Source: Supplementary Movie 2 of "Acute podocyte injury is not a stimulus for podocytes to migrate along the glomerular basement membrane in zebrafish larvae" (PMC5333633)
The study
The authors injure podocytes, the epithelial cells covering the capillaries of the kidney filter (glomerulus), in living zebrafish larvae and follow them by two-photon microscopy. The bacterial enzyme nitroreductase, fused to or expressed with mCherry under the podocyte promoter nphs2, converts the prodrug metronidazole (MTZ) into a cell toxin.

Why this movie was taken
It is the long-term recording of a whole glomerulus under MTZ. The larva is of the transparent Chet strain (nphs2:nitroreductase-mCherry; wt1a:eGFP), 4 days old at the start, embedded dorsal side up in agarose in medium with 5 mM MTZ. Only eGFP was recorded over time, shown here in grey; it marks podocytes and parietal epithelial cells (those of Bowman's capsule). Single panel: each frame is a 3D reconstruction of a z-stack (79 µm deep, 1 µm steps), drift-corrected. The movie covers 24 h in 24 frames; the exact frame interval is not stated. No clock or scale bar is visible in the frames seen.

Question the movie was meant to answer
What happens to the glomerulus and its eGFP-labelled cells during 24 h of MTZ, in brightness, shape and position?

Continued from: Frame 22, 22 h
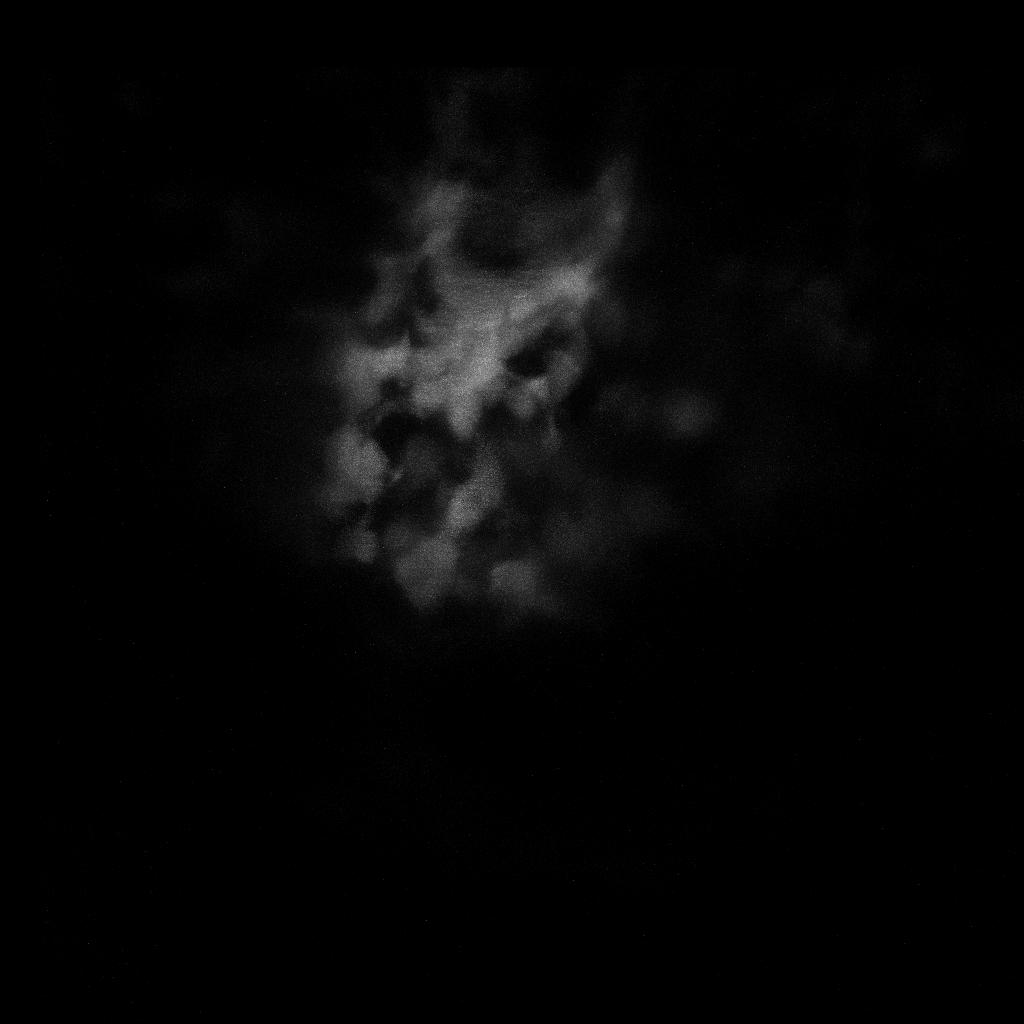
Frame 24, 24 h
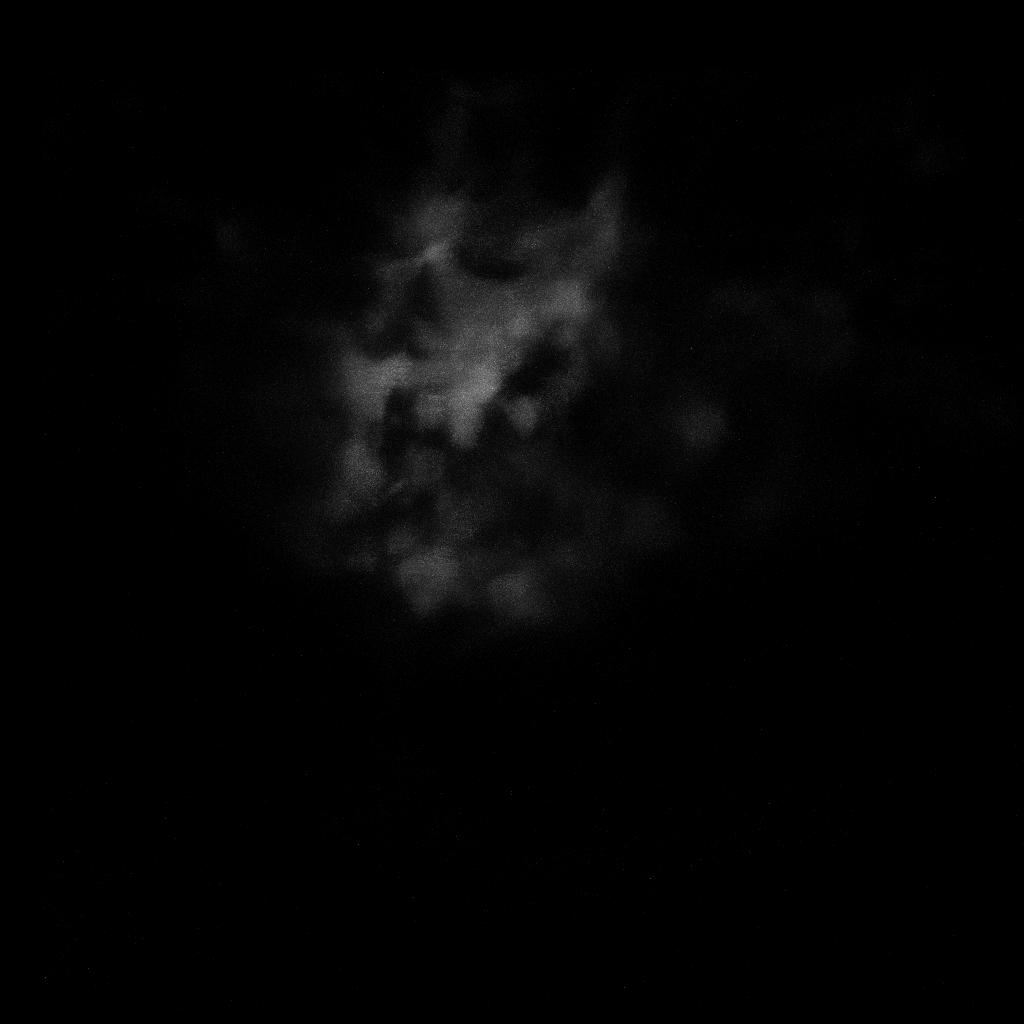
The tuft ends the day still losing visible labelled tissue, again in a late step: it barely changes until 23 h apart from the thin strand fading, then several structures go together by 24 h. The spindle-shaped remnant behind the midline dissolves into haze, a small cell body at the posterolateral edge nearly vanishes, and the labelled wall around a dark space beside the midline thins, leaving one rounded knob. If that space is a capillary lumen or fluid pocket, its podocyte cover is probably rupturing or detaching.

Non-adjacent structures fading at once, with overall dimming, also fits an optical change or bleaching. The midline's posterior knobs look distinct again, so the merging I described at 22 h was probably a tilt effect.

The midline tissue, two posterior cell bodies, a dim lateral one in the brighter lobe and an isolated round body in the other lobe remain. The isolated body holds its brightness while its neighbours fade, so a few labelled cells resist or are still intact. Across 24 h, the movie supports podocyte rounding and hollowing, swelling and then shrinkage of Bowman's capsule, and abrupt loss of labelled podocyte mass from one lobe after the other; it does not settle how many podocytes died, and shows no clear migration or replacement.

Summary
Podocytes hold the glomerular capillaries and form the outer filtration layer; parietal cells enclose the surrounding Bowman's space. Only podocytes make nitroreductase, so MTZ should poison them selectively. Times are approximate; consecutive frames are about an hour apart.

At 0 h the tuft is mostly packed, with a looser anterior cluster in the brighter lobe. At 3 h two small intense bodies appear in that cluster, and by 6 h hollow profiles, probably pseudocysts (fluid trapped under podocytes), extend through the lobe. From 7 to 11 h Bowman's capsule swells by about a sixth in width, first beside the brighter lobe and then beside the dimmer one, while the tuft hardly retreats.

The dimmer lobe then loses nearly two thirds of its eGFP in one frame interval (11 to 13 h), and the brighter lobe half of its own in another (14 to 15 h). The capsule shrinks back over 13 to 18 h, ending narrower than it began. Slower dimming and fragmentation follow. At 24 h, midline tissue and scattered cell bodies remain. I saw no regrowth.

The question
Brightness falls to about a tenth over 24 h, whereas in the paper's nitroreductase-negative control under MTZ it falls early and then holds at about 80%. Part of the gradual fall here is not specific to podocytes, because tissue outside the glomerulus fades too. The two abrupt losses are different: each is confined to one lobe while the other lobe and the midline change little, so podocyte mass was probably lost there, by detachment or by rupture with escape of eGFP. Shape changes from packed cells to hollow ones (3 to 6 h), then to a gapped, disorganised tuft (15 h onward). Position changes most in the capsule, which moves out and then back in. Most remaining cells hold their places, as podocytes do in healthy larvae (PMC6050355), and no podocytes or parietal cells clearly migrate. No detached cells are seen floating, so their fate, their number and their death are not shown.

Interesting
The capsule distends while the tuft is still present, then deflates once each lobe has lost its podocytes. Filtrate may first be trapped and later stop forming or escape. I am fairly confident of both movements, less so of late positions because the contour grows hazy, and not of the cause. The control glomerulus also broadens by roughly a tenth, but slowly and without a gap around the tuft. Injected fluorescent dextran could follow filtration and tubular flow; reducing blood pressure should limit the swelling if filtrate drives it.

Each lobe loses its podocytes all at once after hours of gradual change. In injured rat glomeruli, merging pseudocysts hinder outflow, push on podocytes and lead junction-linked groups to come away together (PMC4264519). That would explain a sudden loss, but it is a guess here. Frames every few minutes with a membrane label would show whether sheets lift off or cells burst.

The forked midline tissue outlasts most of the tuft, remaining recognisable at 24 h. It may contain wt1a-positive cells without nitroreductase, or may simply have started brightest. Its persistence is clear, though it dims several-fold; its identity is a guess. Imaging mCherry, podocyte markers and cell-death markers together would test this.

